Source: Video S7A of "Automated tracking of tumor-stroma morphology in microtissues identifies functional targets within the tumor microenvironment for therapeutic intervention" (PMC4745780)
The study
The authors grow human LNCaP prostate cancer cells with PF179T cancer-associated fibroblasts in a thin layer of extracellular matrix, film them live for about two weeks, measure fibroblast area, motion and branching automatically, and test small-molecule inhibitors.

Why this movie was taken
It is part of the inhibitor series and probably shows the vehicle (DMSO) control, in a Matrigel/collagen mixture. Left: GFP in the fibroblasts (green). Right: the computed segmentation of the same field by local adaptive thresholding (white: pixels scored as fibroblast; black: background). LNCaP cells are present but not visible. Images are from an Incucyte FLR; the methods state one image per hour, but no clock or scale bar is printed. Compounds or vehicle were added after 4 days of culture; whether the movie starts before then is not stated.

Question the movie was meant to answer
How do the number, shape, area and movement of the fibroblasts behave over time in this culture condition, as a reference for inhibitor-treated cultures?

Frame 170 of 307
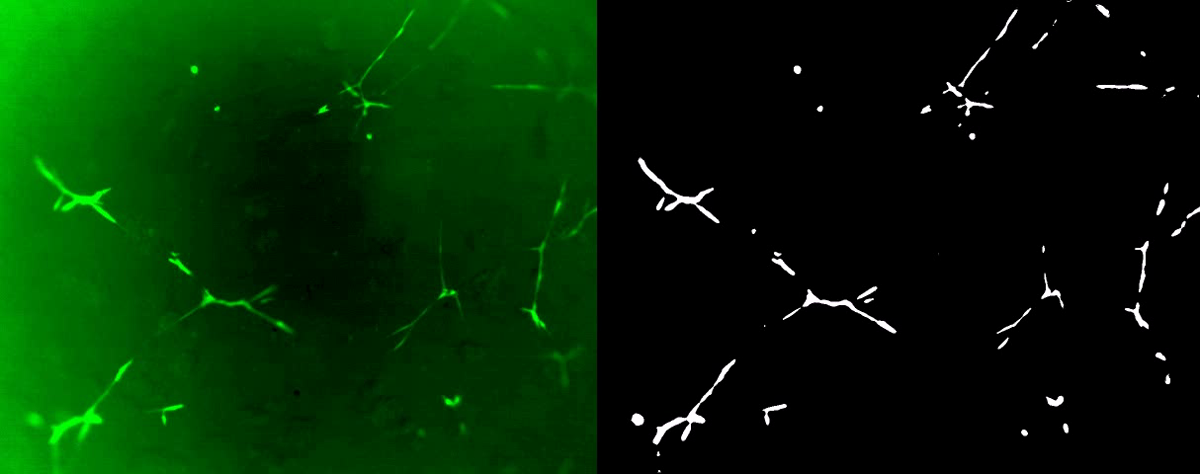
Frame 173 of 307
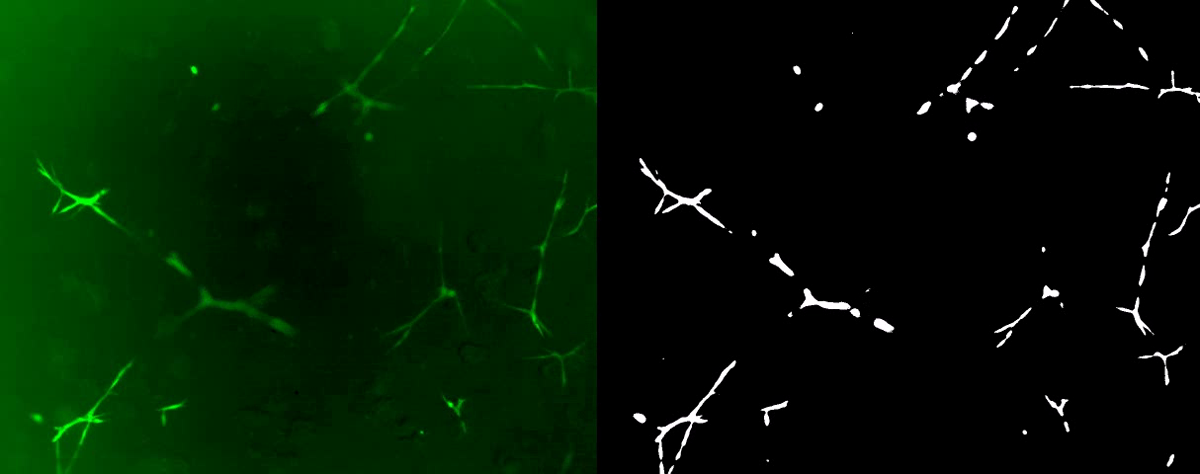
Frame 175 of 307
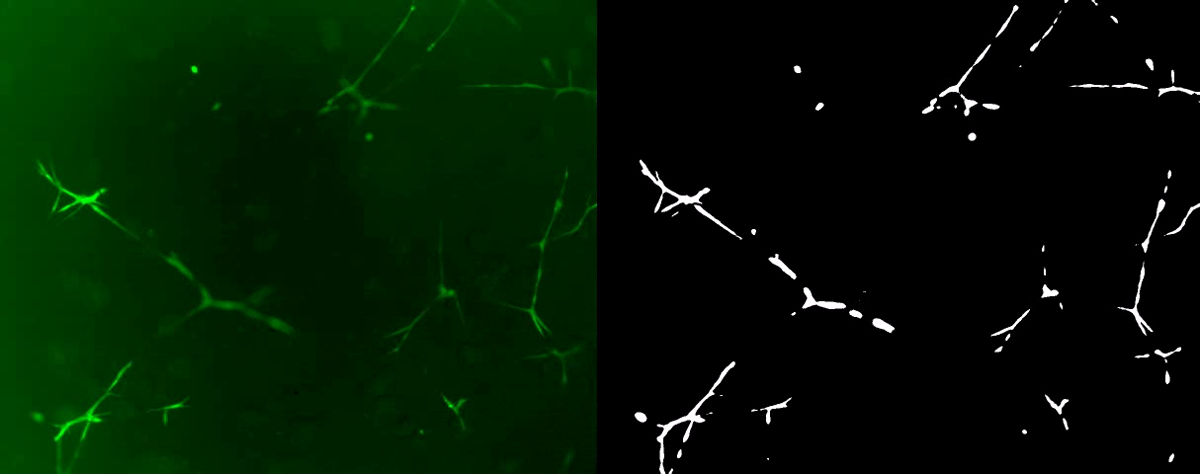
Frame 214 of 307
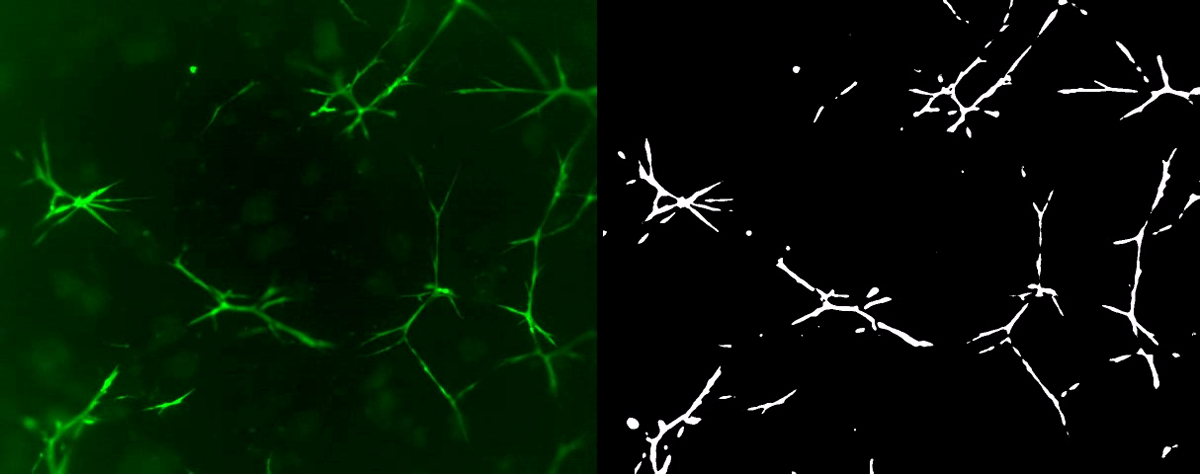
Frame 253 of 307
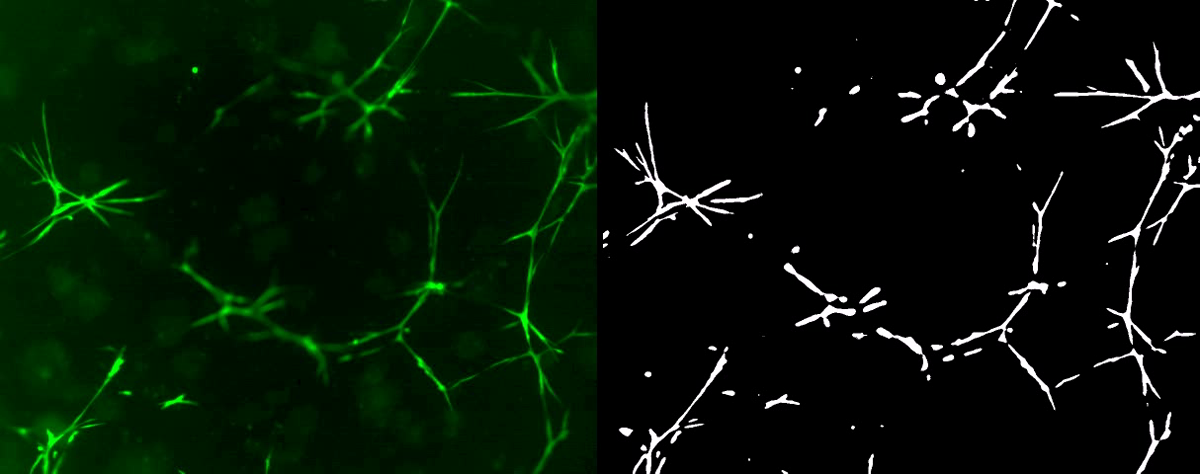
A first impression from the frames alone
A cell rounds at one medium disturbance, stays compact for about four days, and respreads soon after the next. Seen: the cell is triangular with a faint tail at frame 168, is a smooth dot by 170, stays compact with only small irregularities (for example near 202-214), and sprouts tips from about 275, becoming a spindle by 307. The frame 267 haze jump precedes respreading by about eight frames. Established: earlier isolated compact cells in this movie often lost GFP. Inference: this may be a reversible dormant state that fresh medium or mechanical perturbation helps release. It shows that long-lasting roundness is not equivalent to death. With one cell, timing could be chance.

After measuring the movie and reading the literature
Round fibroblast re-spreads after about four days
One fluorescent fibroblast drew in its arms, stayed a small ball for about four days, and grew arms again six frames after what was probably a routine change of culture medium, but this single case cannot show that the new medium woke it.

What cannot be tested comes first. Whether fresh medium releases round fibroblasts needs logged changes, mock handling and replicate wells; whether the cell was dormant needs a cell-cycle marker. None exists here. What follows concerns one cell.

A fibroblast in a soft gel can pull in its arms and look like a dying ball. The first reader saw one such cell stay round between two disturbances and then spread again. The cell is real and was followed frame by frame.

The disturbances are sudden rises in green background at frames 4, 97, 169-170 and 267. Their spacing matches the stated medium-change schedule, and three of three other wells opened jump at about the same frames. Medium change is therefore a strong inference.

At frame 169 the cell became a smooth dot. It stayed compact for about 103 frames, with small protrusions at 178 and 201-211. Its first new process appeared at frame 273, six frames after the last disturbance, and it had three to four processes by 286-290. The track is continuous. In this one case, being round for days was not death.

The story of rounding at one change and release at the next needs correcting. The cell had already contracted at about 145-162, with nothing disturbing the well, and re-extended briefly at 163-167; the event at 169 removed that extension. Its neighbour also became a dot at 169 but was spreading by 184-193. So two of two cells examined retracted at 169, and they recovered at very different times.

The evidence on release is mixed. For it: the timing after 267, regrowth from about 105 after the 97 event, rising field area after each event, and higher raw onset counts soon after events in s014, where segmentation is unstable. Against it: no lasting release after 169; of three compact objects at 267, one clearly respread, one stayed compact and one was too blurred; and main-movie onsets were not clustered after events, 2 in 242 at-risk cell-frames against 10 in 883. That test missed this very cell. A compact cell in s014 did not respread after 169, though that well is probably inhibitor-treated.

The source figures opened, 2 and 5, plot well-level curves, and the passages and captions read do not mention this; supplementary figure images were not opened. Spreading of rounded fibroblasts in collagen within hours is known (PMC2764386), as is respreading of fibroblast spheroids after days (PMC5511858). This is a clear but ordinary single-cell example, useful as a caution against scoring every compact cell as dead.

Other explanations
1. Fresh medium or serum at 267 triggered respreading (about 28%). For: sprouting 6 frames after the event, after about 50 nearly featureless frames; regrowth also began roughly 10 frames after 97; field area rose after each event (20-39 frames after versus the 10 before: 3263 to 4838, 6727 to 10774, 17884 to 19784), although area also rises between events; raw onset counts in s014 were higher soon after events (5 in 298 versus 9 in 1124), with unstable segmentation. Against: no lasting release after 169; protrusions with no event (163-167, 201-211); of three compact objects at 267, 1 clearly respread, (54,454) stayed compact and (332,77) is too blurred to score; main-movie onsets 2 in 242 at-risk cell-frames at 0-14 frames after events versus 10 in 883 at 30-100. By inference a random onset in 173-307 would fall within 6 frames of 267 about 5% of the time, and the case was picked after the fact.
2. Gel movement or a cue from the neighbouring spindle (about 10%). For: the cell shifted about 2 px at 267 and its first process pointed towards the neighbour. Against: the neighbour already reached towards it at 222-240 without effect.
3. Dormancy in the cell-cycle sense (below 5% as something this movie can show): no marker; compact shape is not dormancy.
4. Haze, threshold or focus artefact (below 3%): haze lowers measured area at event frames, but the cell stayed compact and sharp long after, and shape relative to its own peak agrees.
5. Replacement or overlap by another cell (below 3%): continuous track from 169.
6. Mitotic rounding (below 1%): about 100 frames is far too long, and no second cell separated.

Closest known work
Nearest opened: PMC2764386 (keyword passages). Ocular fibroblasts in collagen start rounded, extend and retract processes, and reach full spread by about 6 h. Same: round-to-stellate spreading with repeated protrusion and retraction. Differs: freshly embedded cells, no multi-day round phase, no medium change.
PMC5511858 (keyword passages): myofibroblast spheroids kept 96 or 216 h on agar revert to adhesion and spreading when replated, and it cites reversible nemosis and quiescence in spheroids. Same: viable non-spread fibroblasts respread after days. Differs: multicellular spheroids, transferred by hand.
What is left as new: only that one isolated CAF inside one mixed-matrix co-culture did this in place.
PMC4745780 (source, opened): round in Matrigel, elongated with collagen.
PMC3773009: tried, not in the open collection, not used.

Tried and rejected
Onset statistics: no enrichment in the main movie; higher raw counts soon after events in s014, but several onsets lie where its background and segmentation are unstable (168, 176, 179). The detector did not report the target's own onset, so it lacks a positive control and neither result carries much weight.
Gallery of compact cells: after 97, (321,87) elongated about 18 frames later; (202,202) and (232,282) disappeared between 96 and 97; (297,83) was lost by about 12 frames; others lie in blurred or crowded places. At 169 the second compact object, (419,433), faded without respreading. Mixed fates.
Field area after events: reported above; confounded by haze, debris and steady growth, especially in the inhibitor wells.
Mitosis, replacement, duplicated frames (none found) and focus were considered and rejected.

